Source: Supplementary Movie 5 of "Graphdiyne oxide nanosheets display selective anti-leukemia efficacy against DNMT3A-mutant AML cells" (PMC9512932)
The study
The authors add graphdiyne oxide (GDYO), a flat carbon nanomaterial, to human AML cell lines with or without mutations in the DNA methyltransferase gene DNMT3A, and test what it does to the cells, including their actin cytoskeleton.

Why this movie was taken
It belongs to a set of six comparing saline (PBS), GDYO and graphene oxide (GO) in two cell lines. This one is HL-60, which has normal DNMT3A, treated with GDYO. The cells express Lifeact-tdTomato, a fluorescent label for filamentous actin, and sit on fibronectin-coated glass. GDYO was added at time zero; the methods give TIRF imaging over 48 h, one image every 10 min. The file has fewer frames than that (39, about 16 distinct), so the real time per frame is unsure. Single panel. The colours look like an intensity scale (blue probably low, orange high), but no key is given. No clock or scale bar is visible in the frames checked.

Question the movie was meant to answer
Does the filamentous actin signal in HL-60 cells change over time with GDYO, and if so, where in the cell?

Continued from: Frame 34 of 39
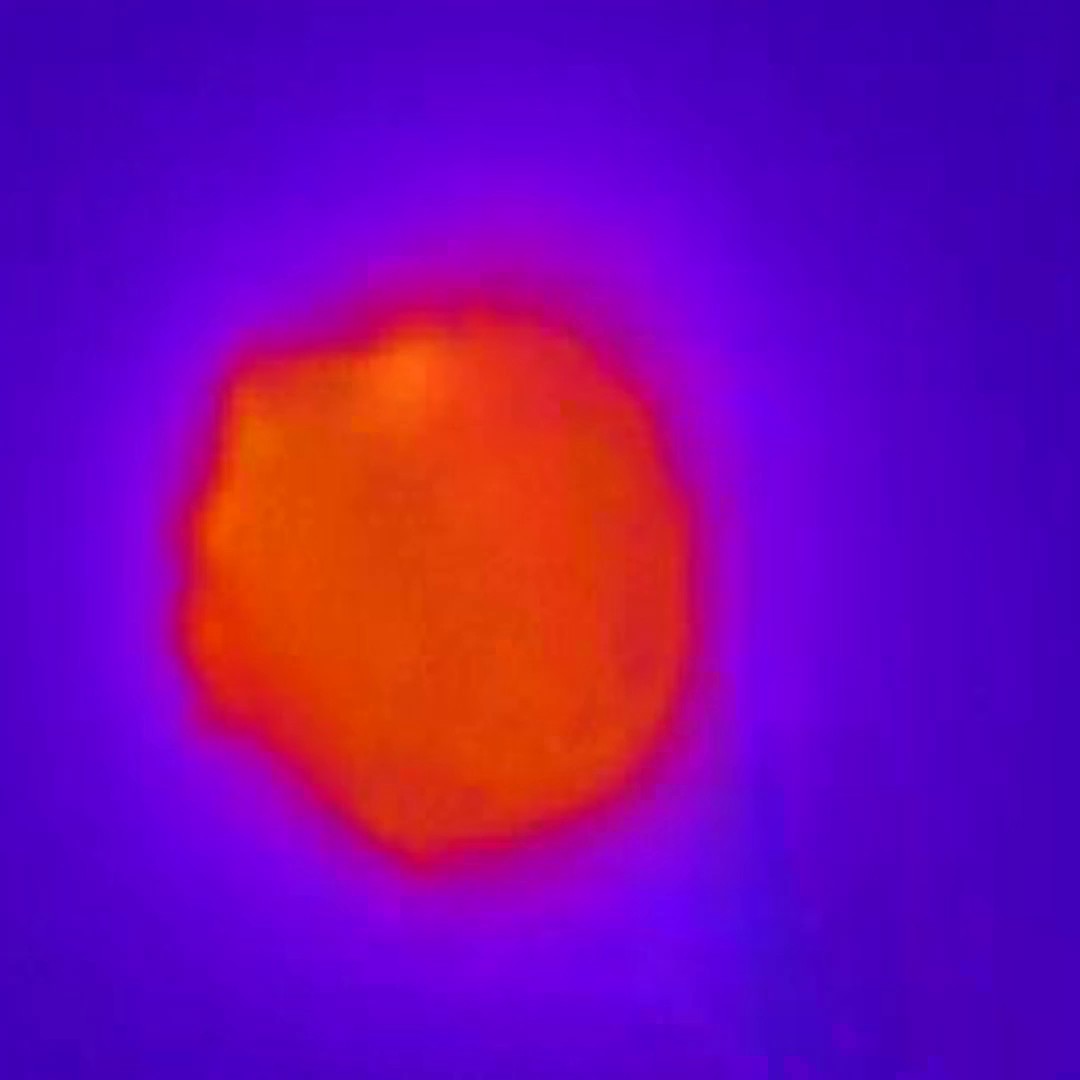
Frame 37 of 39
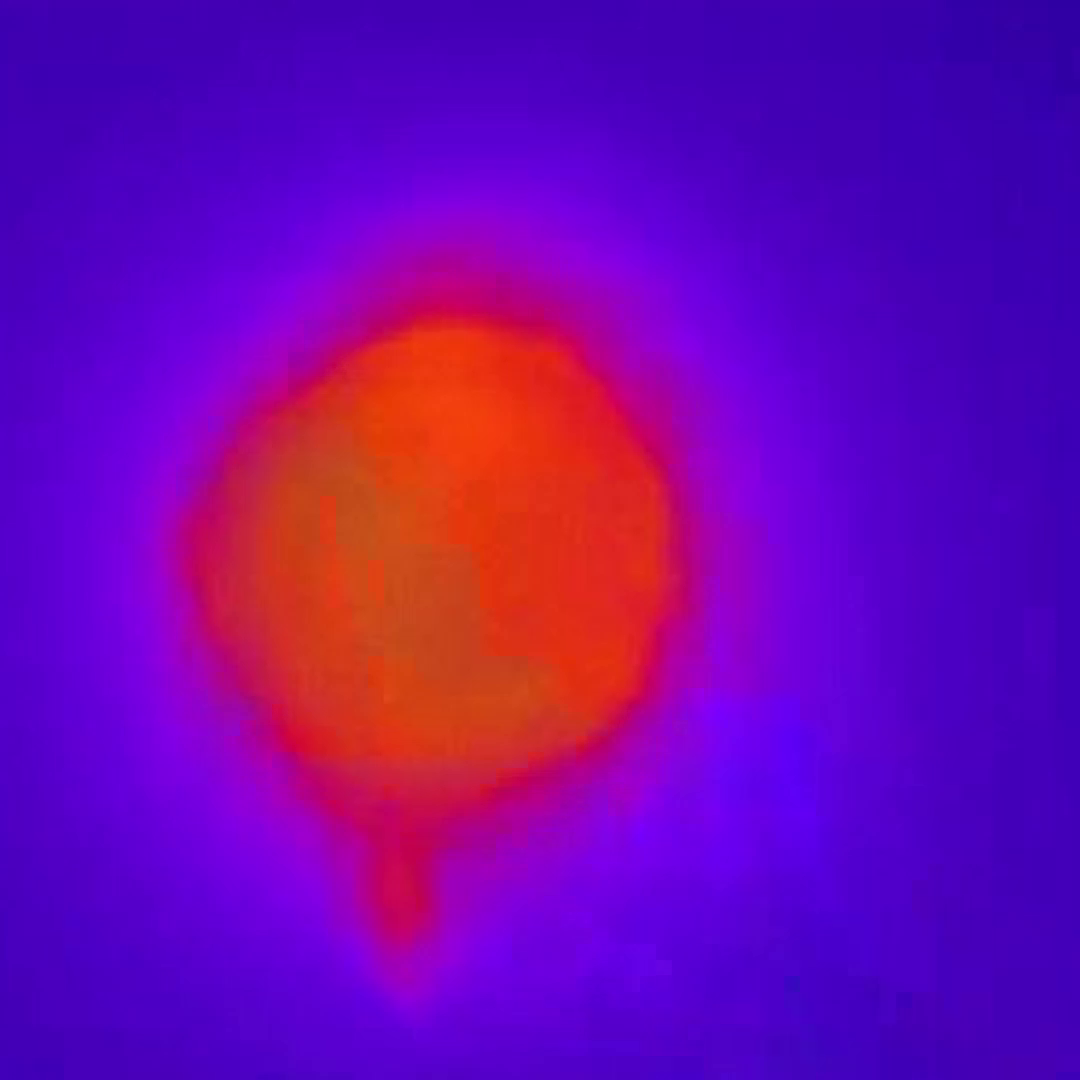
The HL-60 cell has failed to keep its new spread edge: it has rounded up again and put out a single thin process, on roughly the same side as the earlier tapering process. Its Lifeact-rich margin first gathered into a knob beside a notch, then disappeared by the next recorded step, which argues against the stable new front I suggested. A ruffle folding back or a bleb being pulled in would both fit. A faint pointed extension then came and went on another side.

The current tapering process, about a third of a body diameter long, appeared within one step near a small corner of the margin. Its tip passes the recent footprint, so outward actin assembly is likelier than a simple retraction fibre left on fibronectin. Its recurrence on that side hints at a weak, intermittent asymmetry, although the cell may have rolled in between.

Lifeact has lost its strongest patches and is weaker across the body. That could mean some filament loss, but bleaching, or the softer-edged cell lifting from the glass, would look similar. The PBS-treated HL-60 cell dims at least as much by this frame, so the dimming is not evidence of a GDYO effect. The cortex clearly still remodels.

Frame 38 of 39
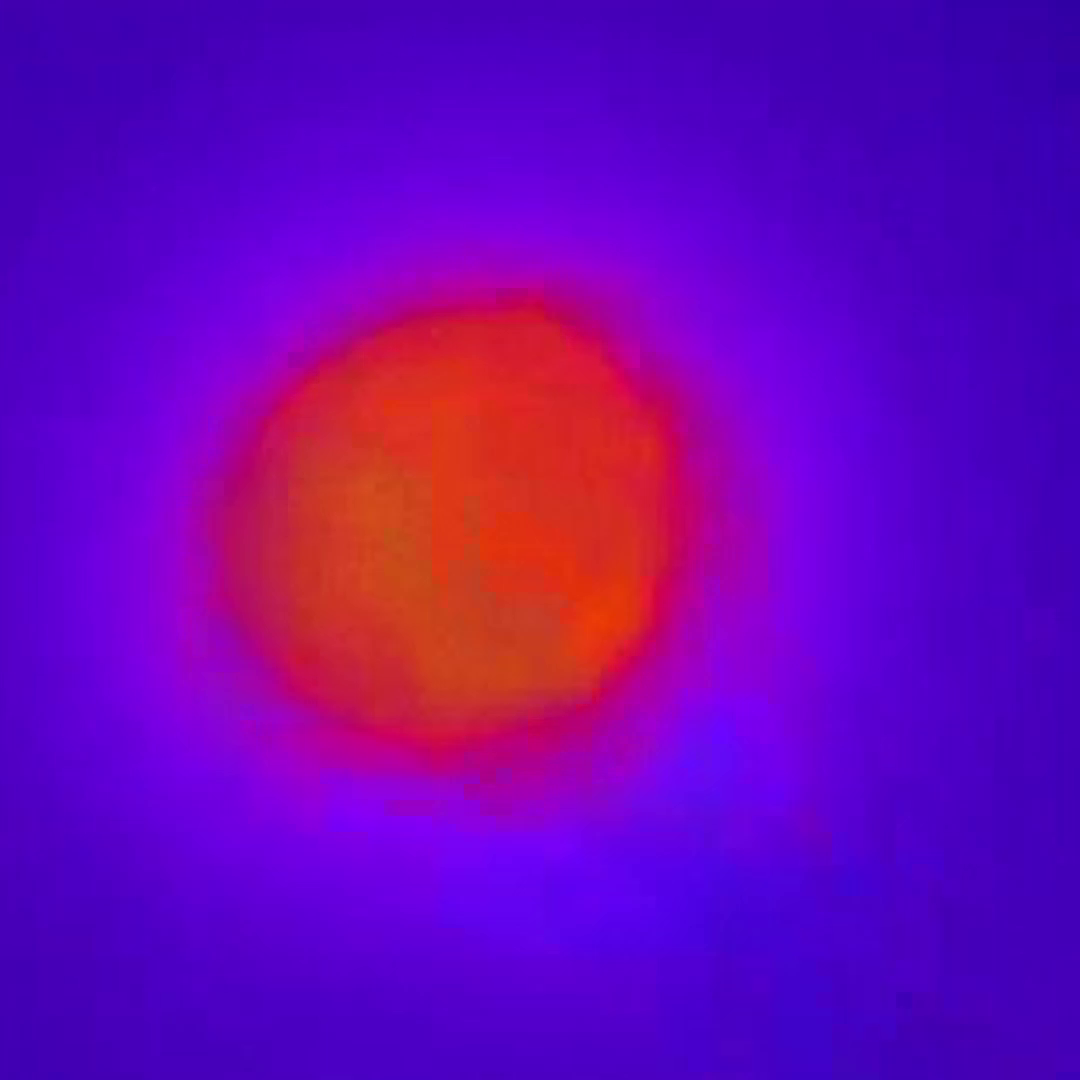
The HL-60 cell has withdrawn its thin process within one recorded step and contracted again, to the smallest footprint so far, about a sixth below the previous frame. This process, like the earlier ones, did not become a lasting tail or front. The margin that carried it has moved inward by roughly a tenth of a body diameter, and the adjoining side has drawn in less, leaving a compact, nearly round body. Probably actin in the process was disassembled or folded back while myosin II tension pulled in its base; a weak Lifeact fringe there could be residual thin membrane or out-of-focus cortex.

Lifeact is a little weaker on the side opposite the old process and along one flank, but a small, marginally stronger patch now lies just inside another margin, away from the withdrawn base. Filaments may have gathered there, or the cortex may be thicker or closer to the glass; compression exaggerates its contrast. The modest dimming continues, as it does in the PBS-treated HL-60 cell, so bleaching or another cause common to both is likelier than filament loss caused by GDYO. Most of the body keeps a high signal, so the clearest change remains local remodelling, not collapse of the actin network.

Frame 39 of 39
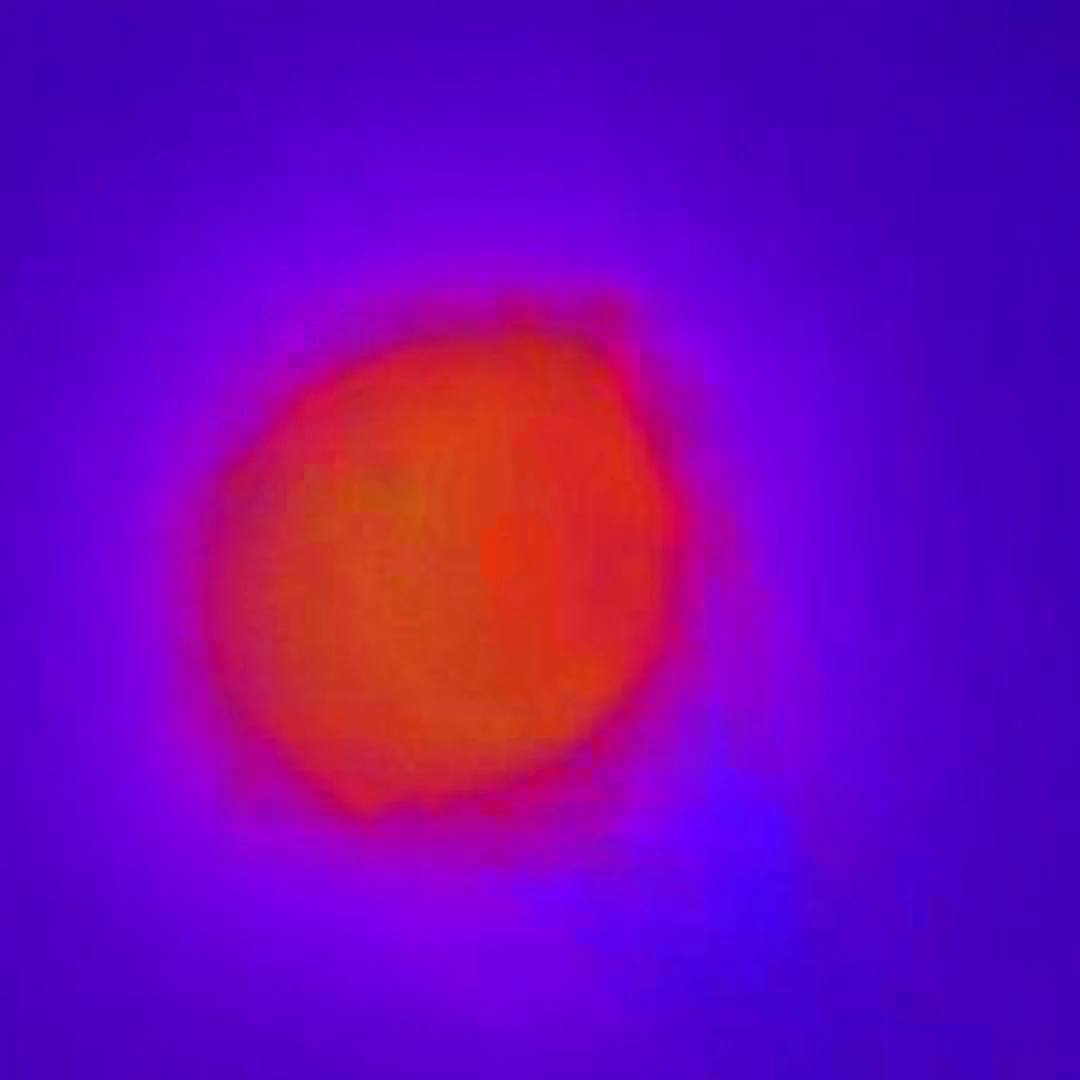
The HL-60 cell has partly reversed its last contraction by re-extending one side and drawing in the opposite one, so its footprint has regained about a tenth and its body has shifted slightly. The margin that carried a weak Lifeact fringe has advanced by about an eighth of a body diameter and ends in a small pointed tip, while the far margin has retreated about half as much. There the cell has formed a blunt corner with a faint extension. Probably new actin assembly pushed out one edge while cortical tension pulled in the other, though a passive roll of a weakly attached cell would look similar.

The stronger patch inside the margin has mostly faded, so it was temporary. Lifeact remains high across most of the body, and the modest dimming has not clearly progressed in this step. Over the whole movie the body signal above background has fallen by roughly a fifth on the display scale, and it falls about as much in the HL-60 cells given PBS or GO. Those cells also push out and withdraw protrusions. The comparison therefore gives no sign that GDYO caused either the dimming or the edge activity here, although it rests on one cell per treatment.

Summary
An HL-60 cell keeps its shape through a thin actin cortex: assembly pushes the edge out, myosin II tension pulls it in, and weak integrin contacts hold it to fibronectin. Lifeact-tdTomato reports filaments plus a diffuse pool; force generators and adhesions were not imaged. Real times are unsure, so I give frames.

At frame 1 the compact cell had strong, nearly even Lifeact and small projections along its margin. By frame 17 it had pushed out a broad lobe, which it took back by frame 26. It extended a tapering process at frame 29, replaced it with protrusions elsewhere at frame 31, and contracted at frame 32. It partly spread again at frame 34, rounded and sent out another thin process at frame 37, withdrew it and reached its smallest footprint at frame 38, and partly re-extended at frame 39. None of these protrusions became a lasting front or tail. The cell ended about a fifth to a quarter smaller in footprint and modestly dimmer than it began.

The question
Yes, but not in a way that points to GDYO. The Lifeact signal changes most at the margin, where protrusions and brighter stretches come and go (frames 17, 29, 31, 34, 35 and 37). Across the body it declines gradually from about frame 29, ending roughly a fifth lower above background if the display follows an ordinary intensity scale, without collapse. The HL-60 cells given PBS or GO dim by about the same amount over the same frames, and both keep protruding and retracting. Bleaching or another shared cause is therefore likelier than filament loss caused by GDYO. The diffuse reporter pool could still hide a small loss, one cell per treatment cannot exclude a small effect, and compression makes late patches inside the cell unreliable.

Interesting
First, the cell repeatedly protrudes without settling on a front, yet the lobe at frame 17 and the processes at frames 29 and 37 all arose on roughly the same side, while those at frames 31 and 34 did not. This could be a weak, intermittent polarity, unless the cell rolled. HL-60 cells must differentiate before they gain neutrophil functions (PMC7804120), which may explain the lack of a stable front. I am fairly sure of the pattern, not the cause. Imaging every few seconds with a membrane marker, with and without Arp2/3 or myosin II inhibitors, would separate blebs from actin-driven processes.

Second, the late footprint is smaller than at frame 1, whereas the PBS cell's grew by about a fifth and the GO cell's shrank somewhat. Weaker adhesion or higher cortical tension could do this, but it may be cell-to-cell variation. The softer late edge is largely explained by dimming and also appears in both controls. My confidence in a GDYO effect is low. Interference reflection imaging and a paxillin marker across many cells would test it.

Third, the paper's OCI-AML3 cell given GDYO loses about two thirds of its signal above background, mostly in an abrupt drop between frames 30 and 32, while the PBS one does not. That suggests a response in that line which this HL-60 cell lacks, although a focus or exposure change could add to so sudden a drop. DNMT3A status is one candidate reason, but two lines differ in much else. Restoring or mutating DNMT3A within one line would test it. None of the three HL-60 cells visibly divides, so the lack of division here cannot be credited to GDYO.

